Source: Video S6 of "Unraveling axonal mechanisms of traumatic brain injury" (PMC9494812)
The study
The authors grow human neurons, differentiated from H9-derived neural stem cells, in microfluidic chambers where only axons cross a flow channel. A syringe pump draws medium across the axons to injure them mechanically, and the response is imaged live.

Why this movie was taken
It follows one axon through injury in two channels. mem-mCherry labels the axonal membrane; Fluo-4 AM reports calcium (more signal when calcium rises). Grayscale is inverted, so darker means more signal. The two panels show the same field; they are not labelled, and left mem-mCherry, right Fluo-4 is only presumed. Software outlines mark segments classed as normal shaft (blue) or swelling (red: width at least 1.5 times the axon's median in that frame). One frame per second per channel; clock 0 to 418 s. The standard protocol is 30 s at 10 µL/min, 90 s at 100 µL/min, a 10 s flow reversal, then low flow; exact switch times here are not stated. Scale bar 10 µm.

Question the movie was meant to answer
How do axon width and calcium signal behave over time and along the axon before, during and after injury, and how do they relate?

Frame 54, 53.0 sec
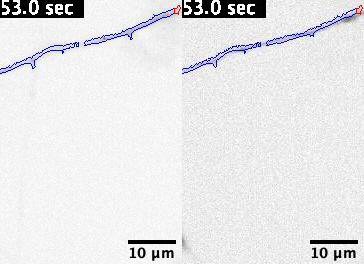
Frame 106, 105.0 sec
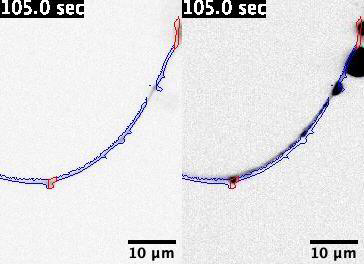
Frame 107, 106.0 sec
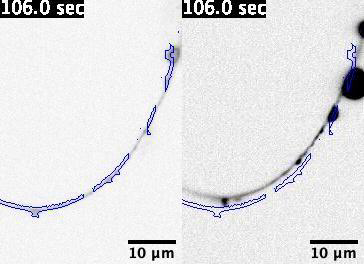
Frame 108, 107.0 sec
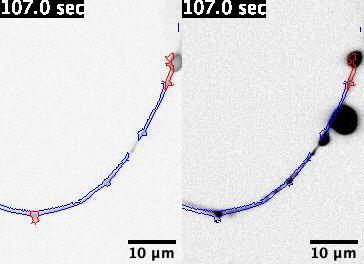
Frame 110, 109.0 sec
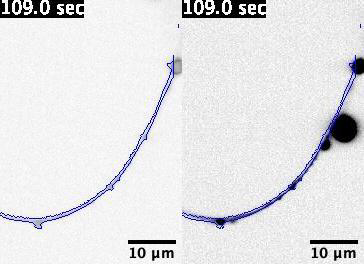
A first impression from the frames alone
Calcium rises abruptly about 17-25 s after the axon bends, not at the moment of largest displacement. Seen: the axon bows at 62-70 s. Thickenings at the low point are classed as swelling from 76 s. Presumed Fluo-4 stays low to 86 s, jumps at 87 s along the lower limb, and appears at hotspots farther up by about 95 s. Known: mechanosensitive channels usually open within milliseconds of load, so a delay of this size needs another step. Inference: the axon may need accumulated tension, membrane failure, voltage-gated amplification, store release or a wave arriving from outside the field. The lower limb leading the upper spots looks more like a spreading or thresholded event than uniform stretch gating.

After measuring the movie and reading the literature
Axon calcium jumps late because flow builds slowly
In the one axon filmed with a calcium dye, calcium stays low for about 20 seconds of bowing and then jumps within about a second at its lowest point, a delay that the paper's own flow measurements make ordinary because the flow takes over a minute to build up.

An axon across a flow channel was bowed by suction while membrane and calcium were imaged. In this one axon, calcium stays low through the early bend and jumps at 87 s. No other movie opened carries calcium, so repetition is untested here.

The jump is real. Fluo-4 minus membrane signal was flat from 65 to 86 s, then rose to 147, 190 and 271 at 87, 88 and 89 s; a measure independent of outline position agrees. It is the largest of four calcium up-steps in the movie. Focus is an unlikely cause, since membrane detail was sharp just before and the shaft was pale where the overlay slipped off it.

The lag, however, is not a wait after a completed bend. The low point moved from 75 px at 62 s to 148 px at onset and 224 px at 118 s: calcium rose at 52% of the excursion. The paper's Fig. 1B shows that flow at 100 uL/min climbs for about 70 s after the pump starts, and Fig. 3C shades injury from about 39 s. Flow was therefore still climbing about 48 s in. A slow load reaching a threshold explains the timing without slow channels. Threshold crossing is inferred; no flow record exists for this movie. Against a simple displacement threshold, the larger step at 104-107 s gave no sustained extra calcium, and three smaller calcium steps follow the injury period.

Onset was strongest at the swellings at the low point, and the left flank followed one to two seconds later, so a wave from the left is excluded and the first reader's thresholded local event is supported. One segment to the right also lit up in the first frame, so spread from one point is not proven.

A thin side process beside these swellings was detected in every frame from 73 to 85 s and not at 86 s. It is a tempting trigger, but it had dropped from view and returned in 20 of 66 earlier frames with no calcium rise, three of four calcium steps have no such loss, and dextran entry was not significant in the paper. Debris arriving at 83 s is another candidate. Cause remains untested.

The source already plots the abrupt onset (Fig. 3C) and shows varied timing among seven axons (Fig. 3B). Its mean calcium climbs soon after injury starts, so a long lag is not general. Puffing and indentation studies already describe local mechanical calcium entry. What remains is the focal site in one axon and one unproven coincidence.

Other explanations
1) Loss of the side process triggers local entry (about 15%). First, against: it had vanished from view and returned in 20 of 66 earlier frames without calcium; a second spike near x 63 faded before 68 s without calcium; only 1 of 4 calcium steps coincides with a loss; visible base about 2 um from the peak; length steady, not stretching; the paper reports no significant dextran entry; noticed after the fact. For: detected in every frame 73-85 s, then essentially gone, with calcium up at 87 s beside it.
2) Fluo-bright sphere reaching the axon's right end at 83 s, with faster low-point motion at 81-83 s, adding drag (about 20%, could act within the favoured explanation). Against: calcium does not start at that end.
3) Wave from outside the field (about 5%). Against: left flank later than centre. A very fast wave from the right is not fully excluded (x 94-103 at 87 s).
4) Store or mitochondrial release (about 15% as main source). For: CGP37157 gave the lowest Ca in Fig. 3F. Not testable here.
5) Focus, overlay or display artefact (about 5%). Flicker is real (for example 90 s) but the rise is sustained and focal.
6) Abrupt second flow step at 86-87 s (below 5%). Low-point motion stays about 2 px/s.
These overlap and need not sum to 1.

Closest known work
PMC9494812 (source, opened): plots the same abrupt delayed onset (Fig. 3C) and the slow flow rise (Fig. 1B). Left over: focal origin at the low point at 1 s resolution, and the side-process coincidence.
PMC7886671 (opened at passages): fluid puffing gives varicosities within 5 s, with TRPV4-mediated Ca influx proposed; same kind of stimulus, local pressure instead of a slow ramp; no Ca lag in the passages read.
PMC10673841 (opened at passages): indenting one neuron evokes calcium plateaus through mechanosensitive and L-type channels that spread into neurites; same local origin and spread, but soma and pipette.
PMC8785443 (opened at passages): varicosities by compression; no comparable calcium timing there.
PMC7005088 and PMC3264548 (abstracts only): axolemma mechanoporation model; calcium waves after axotomy.
8 title-and-abstract searches (a check included) found no paper on side-process loss followed by an axonal calcium surge.

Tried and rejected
Interior-only intensity: unstable under overlay tint and few pixels; replaced by Fluo minus mCherry integrals.
My first-draft emphasis on side-process loss as trigger: weakened by the detection test, which shows earlier disappearances with return and 3 of 4 calcium steps without a loss.
Shaft-position estimate: contaminated by swellings from 82 s, so the 2 um offset rests on 80-81 s and the images.
Focus artefact, wave from the left and a flow step at 86-87 s: rejected as in rivals.
A check stopped at 106 s; a check extends tip detection to 418 s.

